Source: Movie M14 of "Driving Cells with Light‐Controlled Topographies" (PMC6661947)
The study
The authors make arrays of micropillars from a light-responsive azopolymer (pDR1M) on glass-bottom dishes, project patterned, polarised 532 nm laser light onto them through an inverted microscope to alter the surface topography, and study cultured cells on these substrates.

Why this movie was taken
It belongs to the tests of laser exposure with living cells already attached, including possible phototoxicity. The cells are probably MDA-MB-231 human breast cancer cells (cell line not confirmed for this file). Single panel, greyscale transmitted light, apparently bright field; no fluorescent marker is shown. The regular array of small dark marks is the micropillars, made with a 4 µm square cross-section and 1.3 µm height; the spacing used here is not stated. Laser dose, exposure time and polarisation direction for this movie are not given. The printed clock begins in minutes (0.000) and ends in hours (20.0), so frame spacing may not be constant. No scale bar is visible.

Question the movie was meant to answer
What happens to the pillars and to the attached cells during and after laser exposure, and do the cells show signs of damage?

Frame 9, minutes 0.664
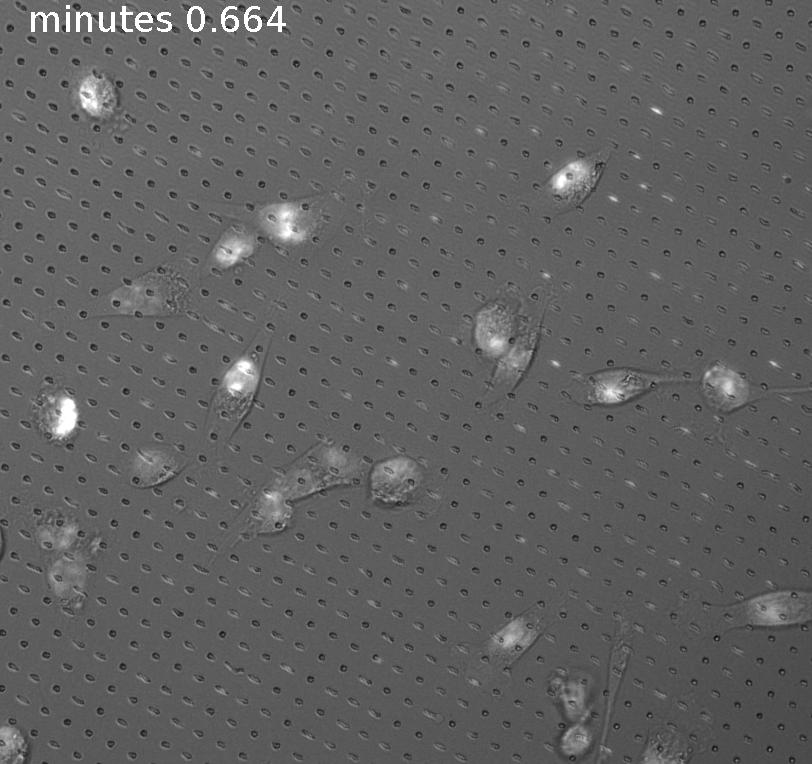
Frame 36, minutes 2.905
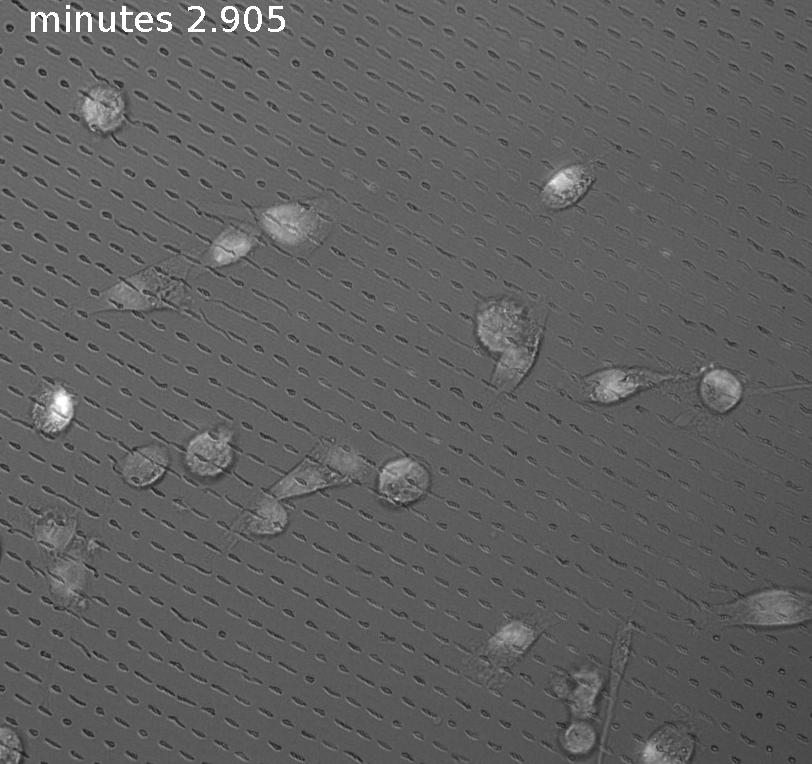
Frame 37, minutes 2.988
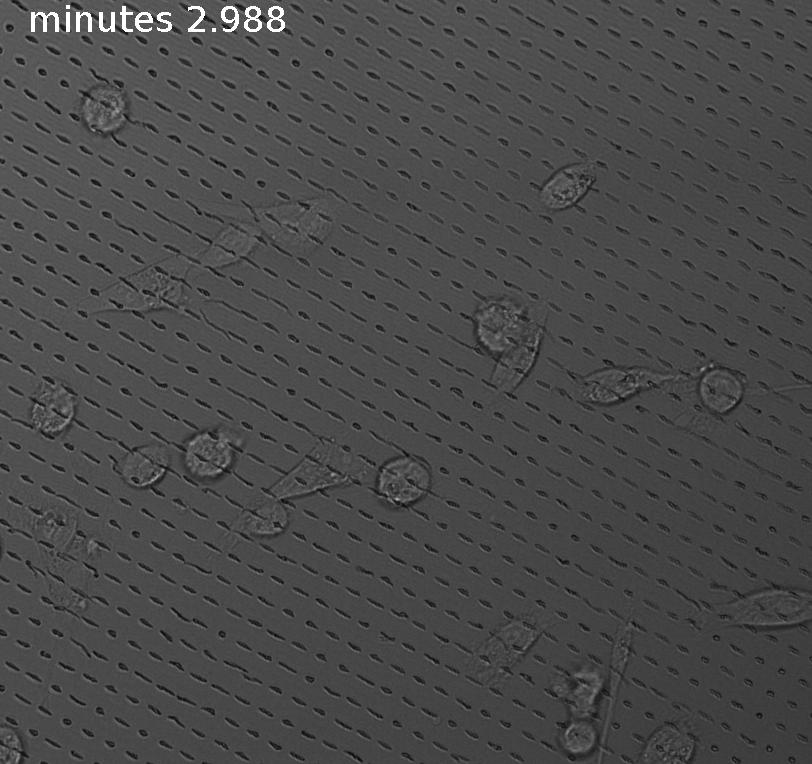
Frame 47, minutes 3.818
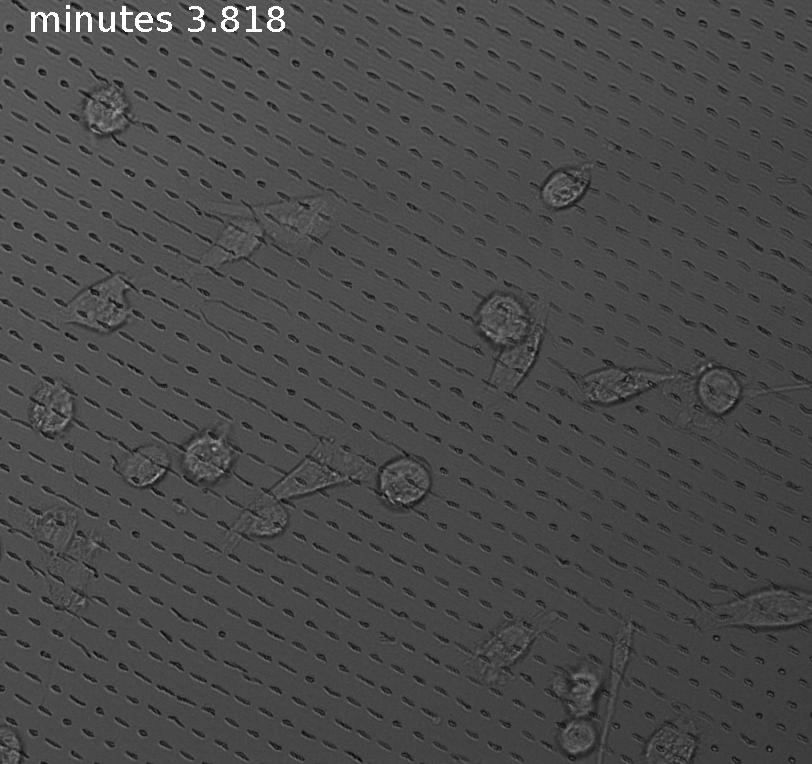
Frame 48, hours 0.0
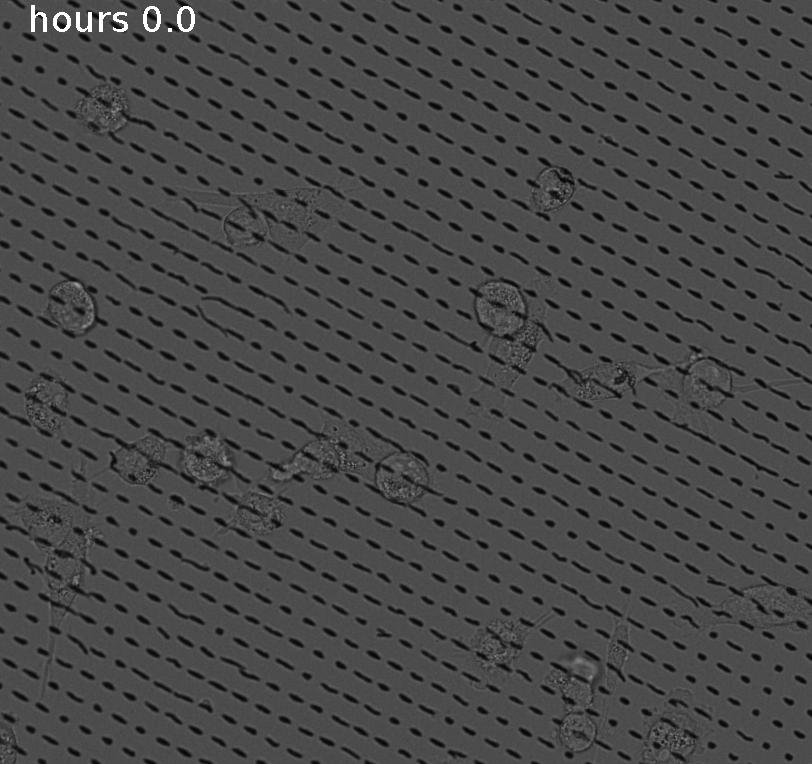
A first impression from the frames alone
Long, bent streaks form at cell edges during exposure and remain as a possible imprint of the cell. Beside the triangular cell, unusually long streaks are developing by 0.58 minutes, ahead of most neighbours, and curve into a two-armed hook whose arms converge toward the cell. A wavy streak also leaves the edge of the top-left round cell. Both persist for 20 hours after those cells have moved. Uniform polarised light should give straight streaks. Inference: traction on light-softened polymer, or focusing and depolarisation of light by the cell, locally redirected flow. Convergence toward the cell is what inward traction predicts, and the early start, before this cell retracts, argues against recoil as the cause.

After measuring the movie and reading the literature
Some softened polymer streaks bend beneath living cells
After laser light stretched plastic micropillars into straight streaks, 15 of 408 streaks under or near living cells were bent, against 2 of 445 elsewhere, and 13 of those 15 bent toward the cell; whether cell pulling caused this was not tested.

The study stretches azopolymer pillars with polarised green light while cells sit on them. Two limits come first. There is no inhibitor, fixed-cell or bead control and only one usable field, so cause is untested. Bends were counted in images from 1-10 hours, so most were not dated to the laser exposure.

The hook is real. Its pillars sit on a regular lattice beforehand. During exposure two streaks grow toward the triangular cell and their tips turn toward each other: the lower from about 30 to 56 degrees, the upper from about 30 to below 11. The bend is visible by frames 10-15, before the cell edge leaves, and its shape survives (correlation 0.98-0.99). The top-left streak is long but barely bent.

The hook is not alone. With cell outlines from pre-exposure frames, 16 of 409 pillars under or near cells are bent against 2 of 445 elsewhere (p=0.004); removing one old particle leaves 15 of 408. Thirteen of 15 point into the cell (p=0.0065). Almost all lie beneath the cell outline, with no excess just outside it, so the hook's position is less typical. In the clearest sequence a straight streak turns and buckles against a rounding cell while the laser is on. By eye, three sites bend during exposure.

Several measurements do not help the traction reading. The hook's early start is explained by its pillars: they are exceptionally bright under the first laser light, and brightness predicts length on bare polymer (Spearman 0.68). At a stricter cut of 5 px the clustering is not significant (p=0.15), streak centroids show no consistent inward shift, and longer arms face the cell only 37 times to 27. Three of 16 bent sites changed or vanished later. Bright bare pillars bend slightly more than dim ones, although 16 as bright as the hook stayed nearly straight.

Mechanical movement of streaks by cells is the best account (about 65%); bending during exposure, then frozen, is about 40%. Dragging of loosened streaks afterwards is the main rival. Cell optics is unlikely because light enters through an inverted microscope (inference).

The paper shows this movie in Figure S4e and plots only aspect ratio; I found no mention of cell-directed bending. The nearest opened paper, PMC12188518, studies light-driven pillars acting on cells. What may be new is the reverse, as a new case of cells bending posts.

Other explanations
1. Later dragging of loosened streaks by moving cells in the dark (a mechanical rival to a light-gated imprint): about 25% as the main cause. (45,570) and (695,627) changed after the laser. It cannot explain the hook, formed before light-off.
2. Pillar heterogeneity or residual film: about 15% for bends, and the best account of the hook's early start and length (Spearman 0.68). On bare polymer bright pillars bend slightly more often than dim ones (>2.5 px: 3.9% of 51 vs 1.0% of 394), which favours this rival. Figure S2 reports an inhomogeneous residual layer. It does not predict clustering or inward direction.
3. Wetting or adhesion changed by cell-deposited material: about 12%, not excluded for the hook; does not explain the buckling sequence.
4. Cell optics (focusing, depolarisation): about 8%. The beam enters through an inverted microscope (Figure 1a), so it should reach pillars before cells (inference). Streaks under cells are longer, not shorter (shift test p=0.002).
5. Debris: true for one of 16 sites, removed; forked marks at (785,178) and (388,637) on bare polymer show that odd shapes occur without cells.

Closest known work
Nearest opened: PMC12188518 (keyword passages): pDR1m pillars deformed by light with cells attached. Same polymer and light-with-cells design; it studies pillars acting on cells, and calls for more work on deformation at the cell interface. Left as new: the reverse direction, cell-associated inward bends that remain. Also opened by keyword: PMC9355574 (azopolymer patterns changed with cells), PMC11347283 (stability of pDR1m ridges in live imaging), PMC10724422 (film deformation triggers calcium). None of the returned passages reports cells bending the polymer; the full papers were not read. Abstract only: PMC4987756 (pillars reshaped by light, no cells), PMC8060400 (cells deflect elastic micropillars). Cells bending compliant posts is established knowledge.

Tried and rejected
Early start as a cell effect: rejected, explained by pillar brightness. Clustering of bright pillars near cells: 16.5% at 5-15 px vs 8-14% further out, untested and not convincing. Inward centroid shift: weak or absent. Longer arm toward cell: 37 vs 27. Bends >5 px: p=0.15. Drift: under 0.3 px per frame in frames 1-47; jump and focus change at frame 48 registered. Hook tracing in frames 14-24 discarded. M6 as replicate: unusable. Note: hook tips were partly assigned to neighbouring lattice pillars, so the hook enters the population count as one site, (193,315).

